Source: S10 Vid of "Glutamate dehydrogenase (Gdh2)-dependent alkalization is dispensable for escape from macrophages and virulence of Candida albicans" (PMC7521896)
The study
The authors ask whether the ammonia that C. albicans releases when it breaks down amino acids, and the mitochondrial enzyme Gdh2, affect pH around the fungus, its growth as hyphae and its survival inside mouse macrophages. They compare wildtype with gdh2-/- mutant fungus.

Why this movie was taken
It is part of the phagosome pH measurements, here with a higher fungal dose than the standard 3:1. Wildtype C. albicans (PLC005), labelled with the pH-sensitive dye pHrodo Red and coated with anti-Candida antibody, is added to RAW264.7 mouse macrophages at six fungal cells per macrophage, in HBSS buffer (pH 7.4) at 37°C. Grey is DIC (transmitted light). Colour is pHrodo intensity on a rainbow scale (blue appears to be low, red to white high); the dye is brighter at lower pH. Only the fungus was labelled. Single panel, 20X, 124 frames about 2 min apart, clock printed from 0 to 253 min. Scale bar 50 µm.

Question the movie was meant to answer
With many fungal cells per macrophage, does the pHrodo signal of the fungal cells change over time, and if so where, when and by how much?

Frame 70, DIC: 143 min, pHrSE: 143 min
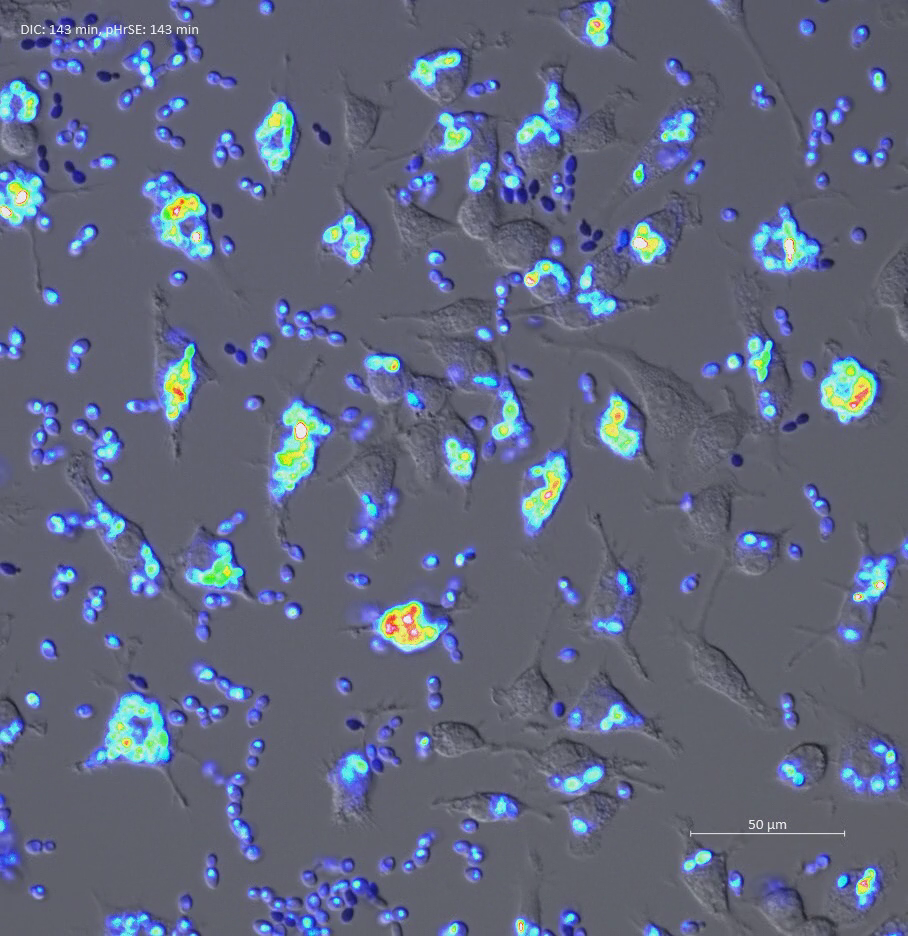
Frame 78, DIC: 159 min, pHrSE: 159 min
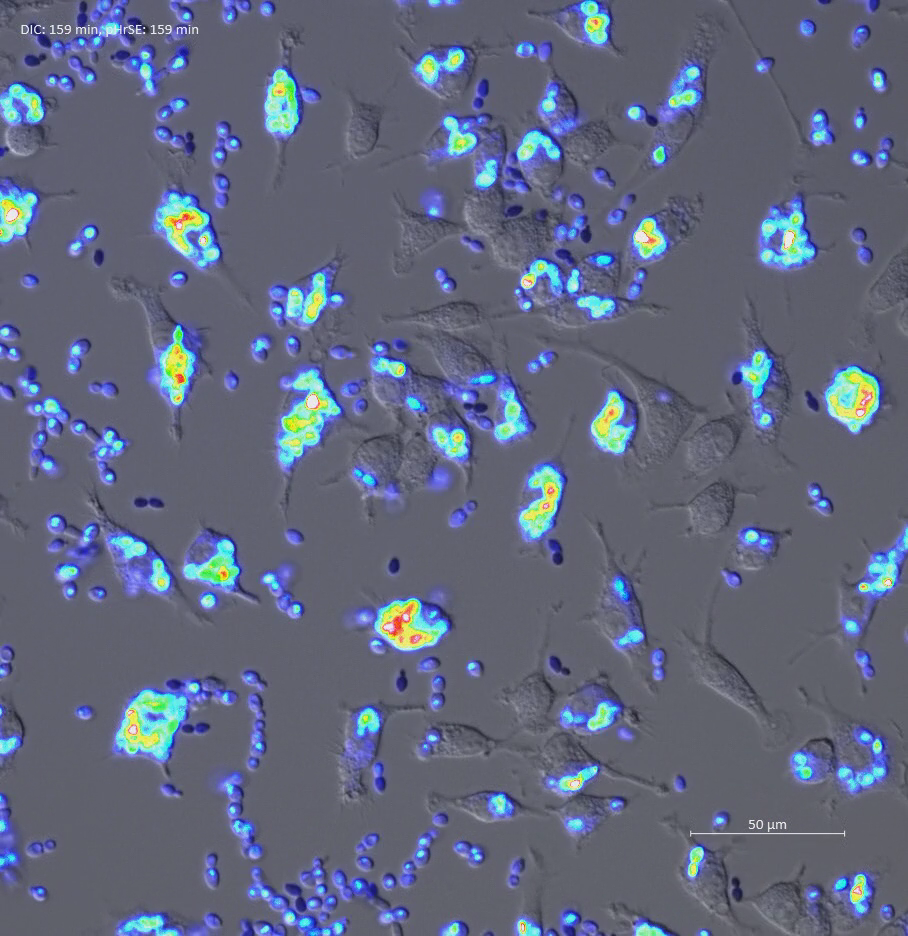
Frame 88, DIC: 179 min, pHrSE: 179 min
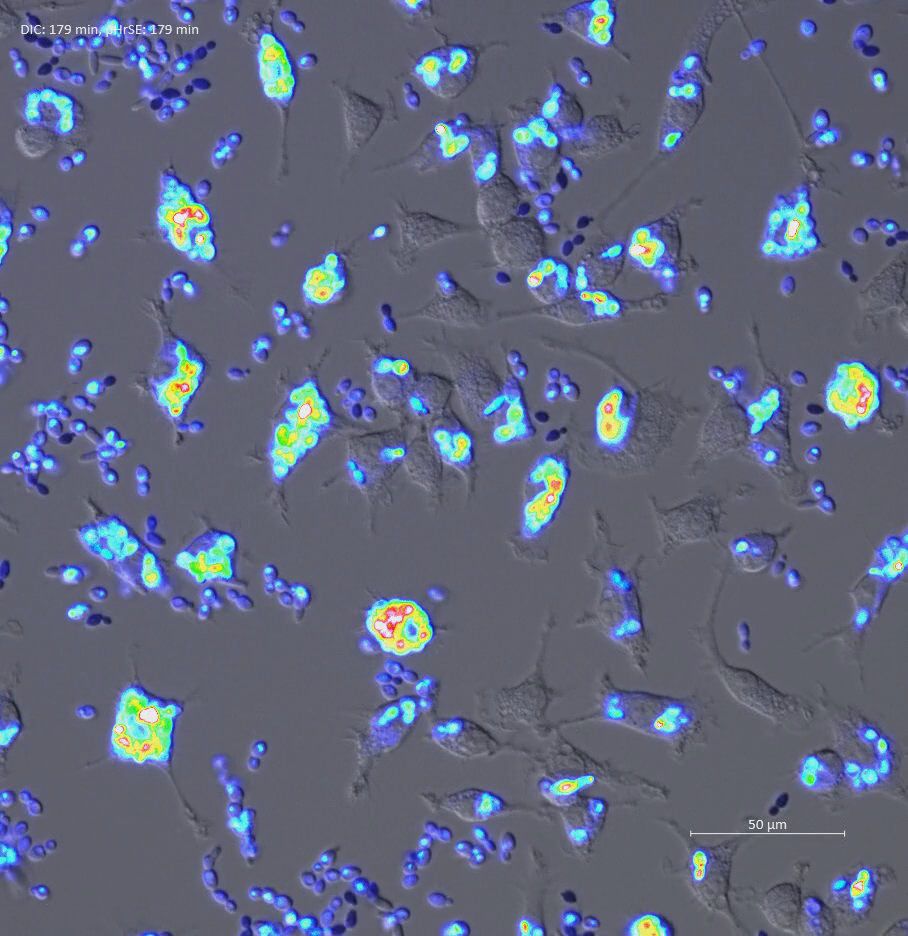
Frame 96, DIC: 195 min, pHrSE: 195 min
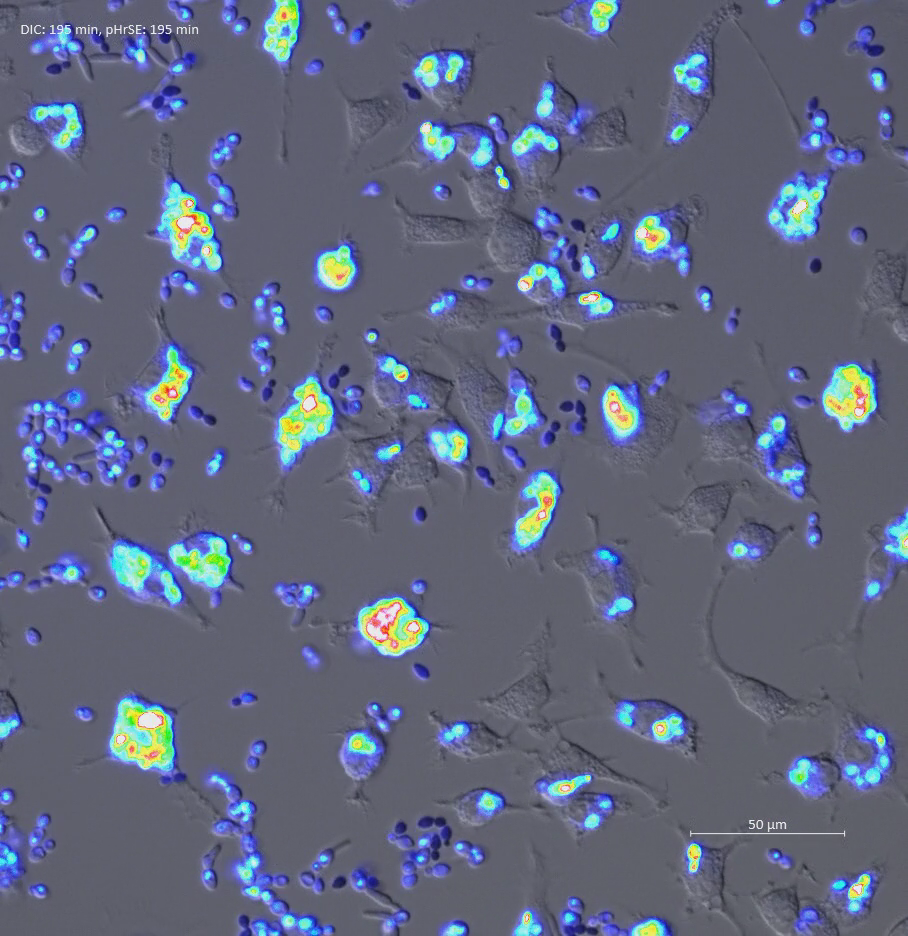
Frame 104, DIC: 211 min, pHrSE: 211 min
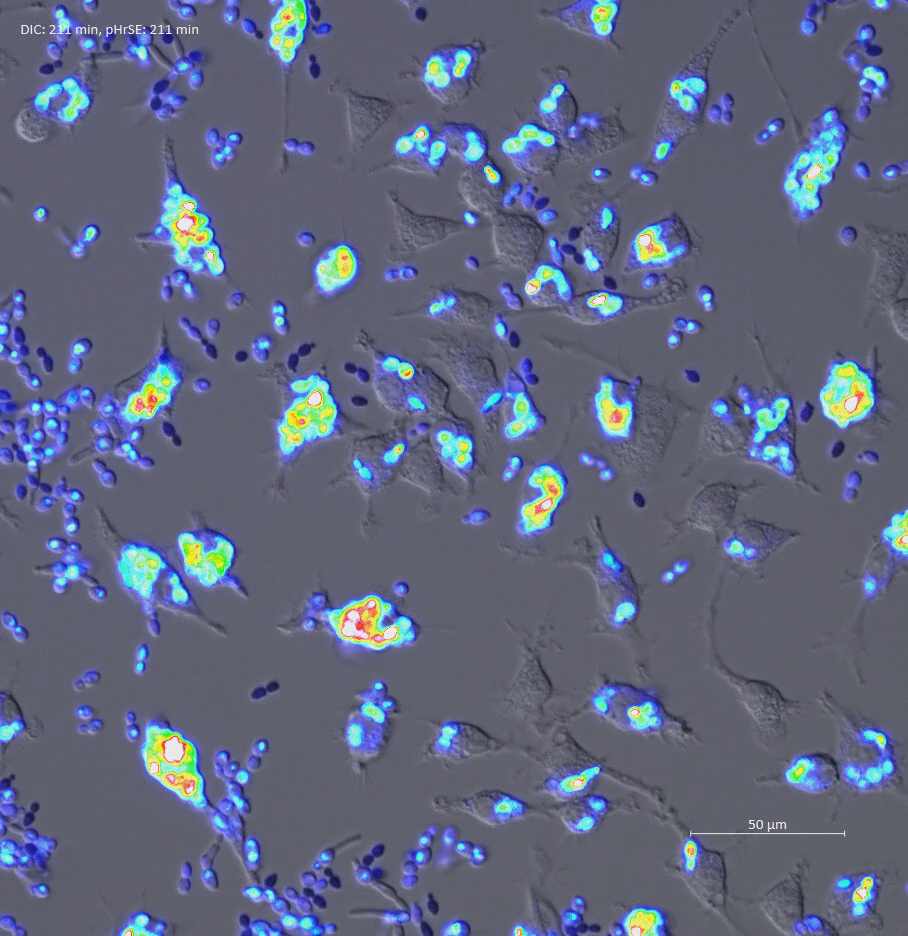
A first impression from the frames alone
A captured pair rises to high signal, then fades to mid without changing shape. Seen: the pair goes from low to mid to high after capture, then fades from high to mid after about frame 105 with both cells still separately visible. Most other loads stay high, so bleaching or lamp drift across the field is a poor explanation. Inference: this may be late partial neutralisation or a leaky phagosome in a minority of phagosomes. Ammonia production is one possible cause, but proton leak, membrane damage, loss of labelled wall and focus are others. A rare late reversal would be lost in a population mean.

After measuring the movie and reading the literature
One swallowed yeast pair dims late, bud first
In one yeast pair taken up by a macrophage (1 pair, 1 movie), the bud dims while its mother is still brightening and then both dim; the movie cannot tell whether this is a change in acidity, loss of dye, or the pair tilting out of focus.

Tests that would settle the cause (z-stack, pH-insensitive dye, damage reporter, raw intensities) are not available, so this report establishes an event in one pair and not its mechanism.

A macrophage at lower right captures a budding yeast pair at about frame 69 of this wildtype, high-dose movie. The first reader saw it rise and then fade after frame 105 without changing shape. The fade is there; the description needs correction.

Its summed colour index goes from 65 at frame 64 to 219 at frame 94, then to 146 at frame 124. A fixed wide aperture loses about 55%. The load in the next macrophage rises, and 43 bright spots have a median change near zero. This pair's mother falls most, but only just: three other spots fall almost as much, so the pair is not unique. Some free cells also dim.

The two cells are out of step. The bud peaks near frames 82-88 and is lower by 104, while the mother still rises; after 104 both fall (correlations -0.63 and +0.74, windows chosen after looking). One noisier measure has the bud briefly bright again near 105. A joined mother and bud probably share one compartment, and one change of acidity could not then move them in opposite directions; sharing was not shown. The outline turns from a necked dumbbell to a rod, and the pair's halo widens, most on the bud side, while the halo of other objects is constant. Tilt or local focus is therefore likely to contribute and could produce the bud-first order. It is unlikely to explain the whole wide-aperture loss, though the colour scale is nonlinear. A haze in the host grows, but it is weak. Shared partial neutralisation remains possible for the second phase.

Screens of S10 and the gdh2-/- movie S11 gave no usable rate, because free cells pass them. Four other movies were only sampled by eye.

The source reports steadily acid phagosomes, plots means, and assigns dips in its one single-cell trace to focus. Fig 6, S7 and S8 do not show this event. Loss of acidity in individual C. albicans phagosomes through hyphal rupture is established, and acidification followed by loss is described with pHrodo in Cryptococcus. What is left is the order, bud before mother, in one pair without a visible hypha. The cause cannot be told.

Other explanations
Late partial neutralisation or leak (about 25%). For: wide-aperture loss, both cells falling after f104, neighbours stable, known in C. albicans phagosomes. Against: opposite movement before f104; the published loss needs hyphae and none is seen here.
Tilt or focus alone (about 20%). For: pair shortens, halo widens most on the bud side where the fade begins, host DIC slightly softer; the authors assign dips in Fig 6B to focus. Against: wide-aperture loss about 55%.
Bleaching or lamp drift (about 5%). For: some free cells fade, e.g. 0.63 to 0.25 over f36-113. Against: neighbours and field rise.
Gdh2 ammonia (under 5%): no strain difference in mean pHrodo; one wildtype pair cannot test it.

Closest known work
Nearest: PMC6134096 (opened), Westman 2018: individual C. albicans phagosomes in RAW cells lose acidity transiently, then permanently, through hyphal expansion; yeast-locked cells do not. Same: fungus, host line, late loss in individual phagosomes. Differs: ratiometric dye, hyphae.
PMC9538179 (opened): pHrodo-labelled fungi in THP-1; acidification then loss in 7 of 42 C. neoformans and 1 of 60 S. cerevisiae events; most C. albicans phagosomes stayed acidic. Same: dye and class of event. Differs: fungus, no mother/bud comparison seen in the passages read.
PMC3953444 (opened): wildtype C. albicans phagosomes less acidic by LysoTracker/FITC; population ratios.
PMC6199499 (abstract only): commentary on Westman.
Left as new: only the bud-before-mother order in one pair without a visible hypha, cause untested.

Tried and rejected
Lamp drift or general bleaching. Repeated frames: none. Field-wide defocus: halo of 122-152 objects per window constant. Fading fraction: 10 of 15 isolated bright S10 tracks pass the fade screen and 8 of 12 in S11, but the 8 plotted from each include free cells, end-on views at capture and edge cases, so neither is a rate of phagosome reversal; the screen is not specific. By eye none of the 8 other plotted S10 tracks shows a clear bud-then-mother order. The 52 spot tracks with follow-up include identity swaps in crowded loads. Germ tube diluting label: no outgrowth, length not increased. Contrast case: a left-hand elongated pair loses peak (0.83 to 0.57) while its total is kept (324 to 312) and its area grows, as blur or spreading would give.

